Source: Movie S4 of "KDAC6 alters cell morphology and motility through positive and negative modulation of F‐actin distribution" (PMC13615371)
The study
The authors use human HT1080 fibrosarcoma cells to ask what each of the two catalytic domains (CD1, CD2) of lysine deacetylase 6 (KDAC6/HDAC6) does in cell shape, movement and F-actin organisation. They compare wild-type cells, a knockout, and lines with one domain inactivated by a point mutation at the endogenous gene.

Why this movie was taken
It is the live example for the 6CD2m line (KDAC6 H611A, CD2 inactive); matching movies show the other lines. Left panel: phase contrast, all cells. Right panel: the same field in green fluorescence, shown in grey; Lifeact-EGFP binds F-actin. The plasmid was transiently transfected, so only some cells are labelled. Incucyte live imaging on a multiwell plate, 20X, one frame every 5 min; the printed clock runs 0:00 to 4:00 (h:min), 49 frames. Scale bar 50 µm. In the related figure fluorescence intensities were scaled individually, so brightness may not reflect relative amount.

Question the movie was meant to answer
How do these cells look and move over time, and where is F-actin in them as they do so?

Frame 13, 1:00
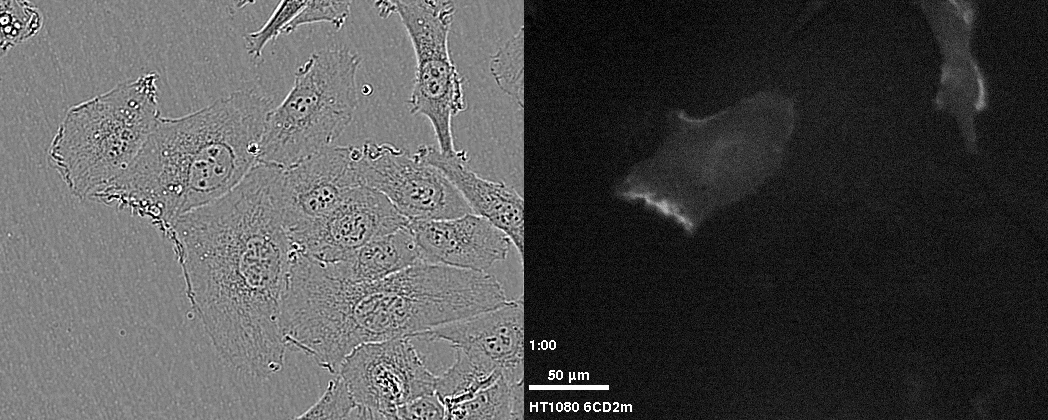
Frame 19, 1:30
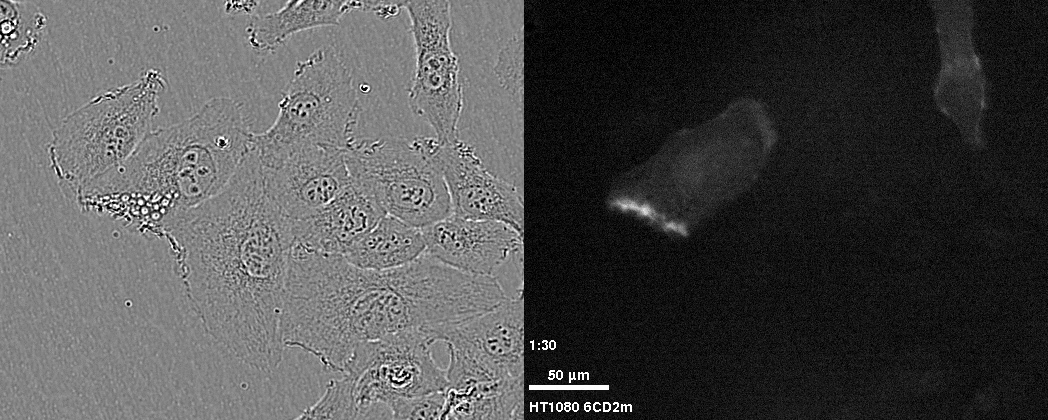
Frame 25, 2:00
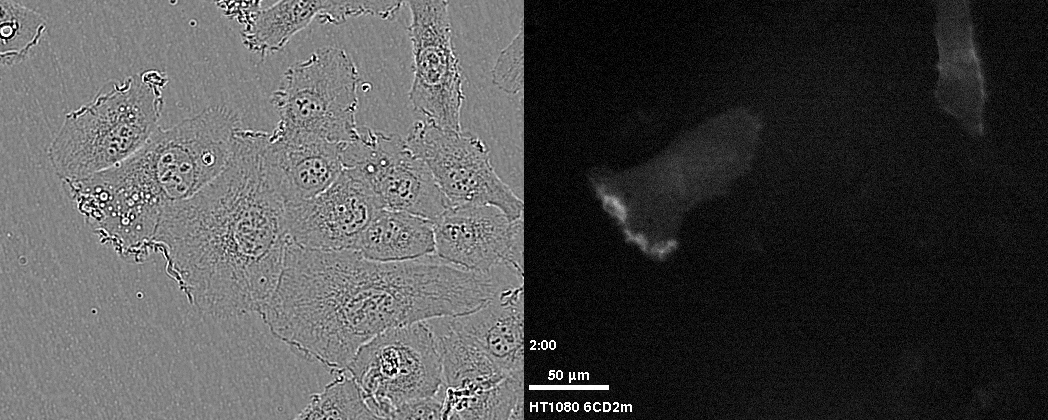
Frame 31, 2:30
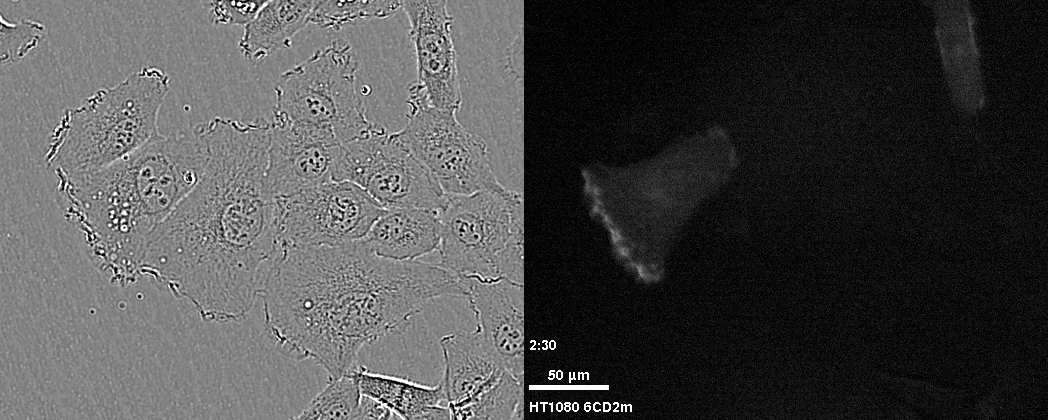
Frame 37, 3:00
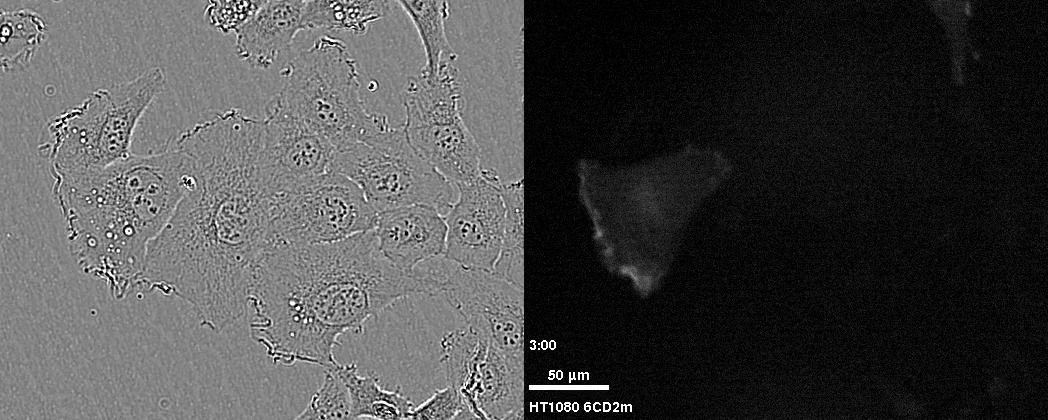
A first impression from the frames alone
Vesicle formation and forward advance may alternate in the same front. Seen: from 1:00 to 1:30 the front holds thick F-actin and vesicles pack behind it, yet it gains only about 5 µm. From 1:30 to 2:00 vesicles thin out and the front advances roughly 10-20 µm. Near 2:40 and 3:50 vesicles pack again while advance is slow. An exception is 2:05-2:30, when vesicles cluster and the lower corner still gains about 15 µm. Known: in other motile cells, such as dendritic cells and Dictyostelium, macropinocytosis and migration can compete for actin machinery. Inference: this front may switch its actin between closing cups and pushing forward, making the slow, pausing movement partly a by-product of drinking.

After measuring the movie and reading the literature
Drinking vesicles do not clearly alternate with advance
In the one crawling cancer cell that could be measured well, bubbles that look like swallowed fluid come and go behind the front, but the front was not slower when there were more of them, and it was slow in the first hour, when they were fewest.

Said first: formation rate, uptake and cause cannot be tested here. There is no dextran, no EIPA, 5-min sampling and one well-labelled 6CD2m cell. The closest proxy for formation, net change in bright vesicle area, leans towards the first reader's idea: negative in 9 of 9 choices, nominally significant in 1 of 9.

The first reader saw a ruffled front that seemed to take turns between making vesicles and moving forward, and proposed competition for actin. The raw material is real. From about 1:00 lucent vesicles gather behind a Lifeact-bright edge. They are probably macropinosomes, by inference.

The described alternation does not hold up in this cell. I segmented it, measured signed front displacement and counted vesicles in two ways. Mean advance is 7.5, 9.2 and 9.3 µm in the three half-hours from 1:00; the reader's larger contrast comes from the leading corner of a turning edge. Vesicles do not thin out as the front moves: mean count rises 19.7, 26.0, 28.9, and the strip merely disperses. The vesicle-poor first hour is slow, and the pause near 2:40 has less bright area than the advance before it. The pause at 3:50-4:00 does fit the reader's idea.

Vesicle load and the following 15-min advance are uncorrelated or weakly positive. Along the front, stretches with more F-actin advance more (rho 0.27, CI 0.16-0.37), while vesicle density shows no relation. An implanted loss of 4 µm/h per SD would have given rho -0.55: strong coupling is unlikely, weak coupling remains open. Edge Lifeact against advance 30 min later is also negative (rho -0.61, p 0.07).

Four labelled cells in the other three movies and one unlabelled neighbour show no negative relation of note, by crude measures. So the count is 0 of 6 cells, only one of them measured well, and I claim nothing about the line.

The likeliest account is a shared active front giving ruffles, vesicles and protrusion, with turning and local retraction making the pauses. That step is inferred.

What I read of the paper, its movies' captions and Figs S2 and S3 does not relate vesicles to movement; Fig 3 itself was not available to view. The idea is established in dendritic cells and reviewed as 'eat vs walk'. This movie adds no established new case.

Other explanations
1. Actin competition (drink or drive). FOR: precedent in Dictyostelium and dendritic cells; net near-edge change negative, 1 of 9 choices p 0.024; edge Lifeact 30-min lag rho -0.61, p 0.07; 3:50-4:00 fits. AGAINST: load shows no negative relation; windows go the other way; edge Lifeact favours local advance. Strong form about 0.07, weak form about 0.13. A purely geometric cause of the net-change trend (the near-edge band moves with the edge) is untested.
2. Turning and local retraction of the front, independent of vesicles. FOR: in 3:30-4:00 parts of the edge range from -11.9 to +8.3 µm. AGAINST: does not explain the shared rise after 1:00. About 0.3, compatible with the best explanation.
3. Neighbour contact limits advance. FOR: the cell is flanked by cells; the paper reports that non-isolated mutant cells spend 5-10% less time moving. AGAINST: distance and velocity did not differ in the paper; not measured here. About 0.1.
4. Phototoxicity or Lifeact effect. FOR: repeated exposure. AGAINST: unlabelled cells in the field also form vesicles; that does not exclude light damage. About 0.05.

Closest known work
Nearest: PMC4491822 (passages opened): dendritic cells alternate fast and slow phases, with myosin IIA at the front and efficient macropinocytosis in slow ones. Same idea; here there is another cell type, no tracer or myosin, and no clear antagonism. PMC10212538 (passages opened): 'eat vs walk' review, including Dictyostelium and possibly limiting Arp2/3 or actin; it contains the first reader's hypothesis in general form and cites Veltman 2015 'Drink or drive' (not opened). PMC8236918 (passages opened): CYRI loss affects macropinosome completion and raises cancer-cell migration speed. PMC8355319 (abstract opening only): macropinosomes form from ordinary ruffles. Searches found no HT1080 or HDAC6 paper with this alternation. Left as new: nothing established; a single-cell null.

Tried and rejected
A large-vesicle-only count was zero in nearly all frames because of scale limits. The a check front velocity includes defocused frame 1 and a few stray edge pixels; a check keeps the largest connected front, but the velocity series in checks is the a check one from 1:00 onward. Nominally significant lags in a check (N at -20 and -10 min, dN at +30 min) are positive and uncorrected for many tests. The neighbour's front trace in a check catches stray points and lies outside the edge in places, so its null carries little weight.

